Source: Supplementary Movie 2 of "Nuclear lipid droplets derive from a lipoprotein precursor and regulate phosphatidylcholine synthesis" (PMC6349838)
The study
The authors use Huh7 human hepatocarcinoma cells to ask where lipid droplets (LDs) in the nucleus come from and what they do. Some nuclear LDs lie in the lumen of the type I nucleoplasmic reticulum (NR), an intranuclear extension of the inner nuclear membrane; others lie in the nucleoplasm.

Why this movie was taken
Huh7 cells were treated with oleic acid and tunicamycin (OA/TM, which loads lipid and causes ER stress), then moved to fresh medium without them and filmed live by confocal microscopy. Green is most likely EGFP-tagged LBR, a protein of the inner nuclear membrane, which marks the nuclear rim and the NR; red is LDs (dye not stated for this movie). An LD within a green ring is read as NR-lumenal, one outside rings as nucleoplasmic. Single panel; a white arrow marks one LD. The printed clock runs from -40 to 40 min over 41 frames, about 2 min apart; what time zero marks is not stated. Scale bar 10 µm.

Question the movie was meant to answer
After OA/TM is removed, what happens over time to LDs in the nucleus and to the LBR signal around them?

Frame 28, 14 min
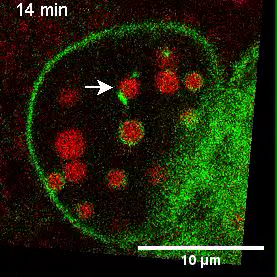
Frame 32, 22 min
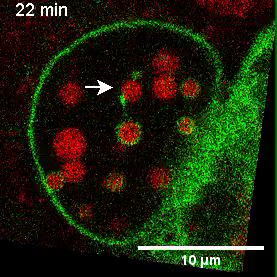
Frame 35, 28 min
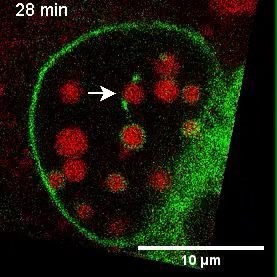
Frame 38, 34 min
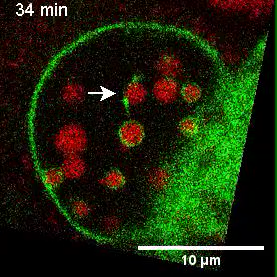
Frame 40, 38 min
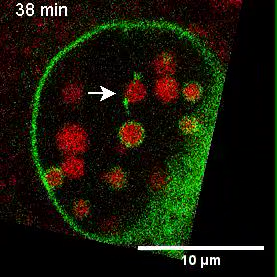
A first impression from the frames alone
An LBR strand links the opened remnant to a neighbouring sheath that stays intact. Frames: a tail on the bar is hinted at by 10-14 min, becomes a thin strand from 16 min and reaches the lower sheath at 18-20 and 30 min, while that sheath remains a ring. Inference: if the strand is a hollow tubule, one compartment failed without opening its connected neighbour. That would require the neck to be constricted, sealed or collapsed. The strand may have existed before and become visible as the droplets moved, or it may have been pulled from the remnant.

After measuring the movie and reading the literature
Burst droplet sheath appears tied to intact neighbour
In the one bursting droplet sheath seen in this film of a liver-cell nucleus, a thin membrane thread later appeared between the collapsed remnant and the sheath of a neighbouring fat droplet, which kept its ring for the remaining 40 minutes.

Lipid droplets in hepatocyte nuclei can lie in the nucleoplasmic reticulum (NR), wrapped by inner nuclear membrane. The paper shows that this wrapping breaks and frees the droplet. The finding is that, after the arrowed sheath broke, an LBR strand joined its remnant to the next sheath, which stayed whole. It is one event in one nucleus. Membrane continuity, a hollow strand and sealing of the neighbour could not be tested, and a strand was not found before opening.

The strand itself is real. In 13 of 13 frames from 16 to 40 min, the weakest point between remnant and lower ring beats 29 other directions; so do 4 of the 7 frames before that. It is best at 18-32 min and fades near the ring to control level by 34-40 min. It does not continue beyond the ring.

The lower sheath did not open. Of 12 ring sectors, the upper droplet went from none dark to 3 at 0 min and 5-11 later, while the lower had none dark in 16 of 20 frames and one in the other four, all late. That slight dimming counts mildly against "intact".

The remnant behaves as if tethered. The bar shortens and turns to point at the lower droplet. A second remnant lies near a spike present before opening. So the sheath probably withdrew to two attachments. The authors' micrographs show a lumenal droplet with NR on two sides (Fig 2b) and a stalk to a lumenal droplet (Supp Fig 2b).

Both remnants lose LBR, the bar about 60%, while the rim is steady and the lower sheath does not gain. There is thus no evidence of flow into the neighbour. Some defocus contributes, since the upper droplet dims slightly.

The functional claim is weaker. LBR reports membrane, not lumen, so a leaky sheath still wrapped on its droplet would look the same. The strand may have formed after opening, or pass out of plane. Movie 3 helps in part: perilipin-3 coats one droplet as it opens (ring contrast 5-13 just before, mostly 40-65 after, with dips), while its touching neighbour shows no perilipin-3 rim to the end. LBR there is too faint to prove that the neighbour stayed sheathed, and no shared lumen is known. Movie 1 cannot be decided.

The passages read do not describe the link, and searches found no such report. What is new is a live example of published architecture. The authors' z-stacks could test continuity; a lumenal KDEL reporter could test sealing.

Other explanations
1. Link made after opening: remnant stuck to, or was pulled onto, the lower sheath (about 20%). For: no strand in group means before opening. Against: weak on-axis signal already in 4 of 7 frames 22-28. Not excluded. 
2. Strand passes above or below, or ends short, without joining (about 30%). For: single plane; gap near the ring at control level in 38-41. Against: no continuation beyond the ring (mean 10 vs 7-13 elsewhere), though a strand leaving the plane would also show none. 
3. Noise or display artefact (<3%). Against: first of 30 directions in 13 of 13 frames. 
4. Focus change made an old strand visible, and dims the remnants. For: upper LD red falls over time (rho -0.61) and tracks the bar (rho 0.62); this is compatible with the main reading for the strand. Against defocus as the whole cause of bar loss: LD down about 5-10%, bar about 60%. 
5. LBR drains through the strand into the lower sheath: not supported, no gain there. Onward flow to the envelope, degradation and defocus cannot be separated.

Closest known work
PMC6349838 (source, opened) is nearest. Same: single sheath opening after washout; static EM of NR tubes on lumenal LDs. New here: one live case of a thread between an opened and an unopened sheath, with the remnant shrinking and turning towards it. 
PMC8846306 (opened, keyword passages): NR rupture releases nuclear LDs; no linked sheaths in the passages read. 
PMC9243388 (opened, keyword passages): NR as branched, dynamic tubules (chiefly type II); nothing on rupture of one compartment in the passages read. 
PMC6371920 (abstract only): yeast nuclear LDs with Seipin-dependent membrane bridges at the INM, not sheath to sheath. 
PMC7266991, PMC12879034 (abstracts only): PML, nuclear LDs and INM.

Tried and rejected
Saturation: 0-7 pixels ≥250 in the bar per frame. Bleaching: rim steady. LBR transfer to the lower sheath: no gain. Strand before opening: not in group means, 4 of 21 frames marginal. Crossing over the ring: no continuation. Growing spacing as the trigger for visibility: dropped, since 40-45 px also occurs early without a strand. LBR ring contrast in Movie 3 as proof that the neighbour stayed sheathed: too weak (about 20-34 after, vs 14-36 at the opened droplet). Movie 1: LBR collapses to an arc on the side of a touching LD, no gap. Movie 4: no opening seen in 12 sampled frames.

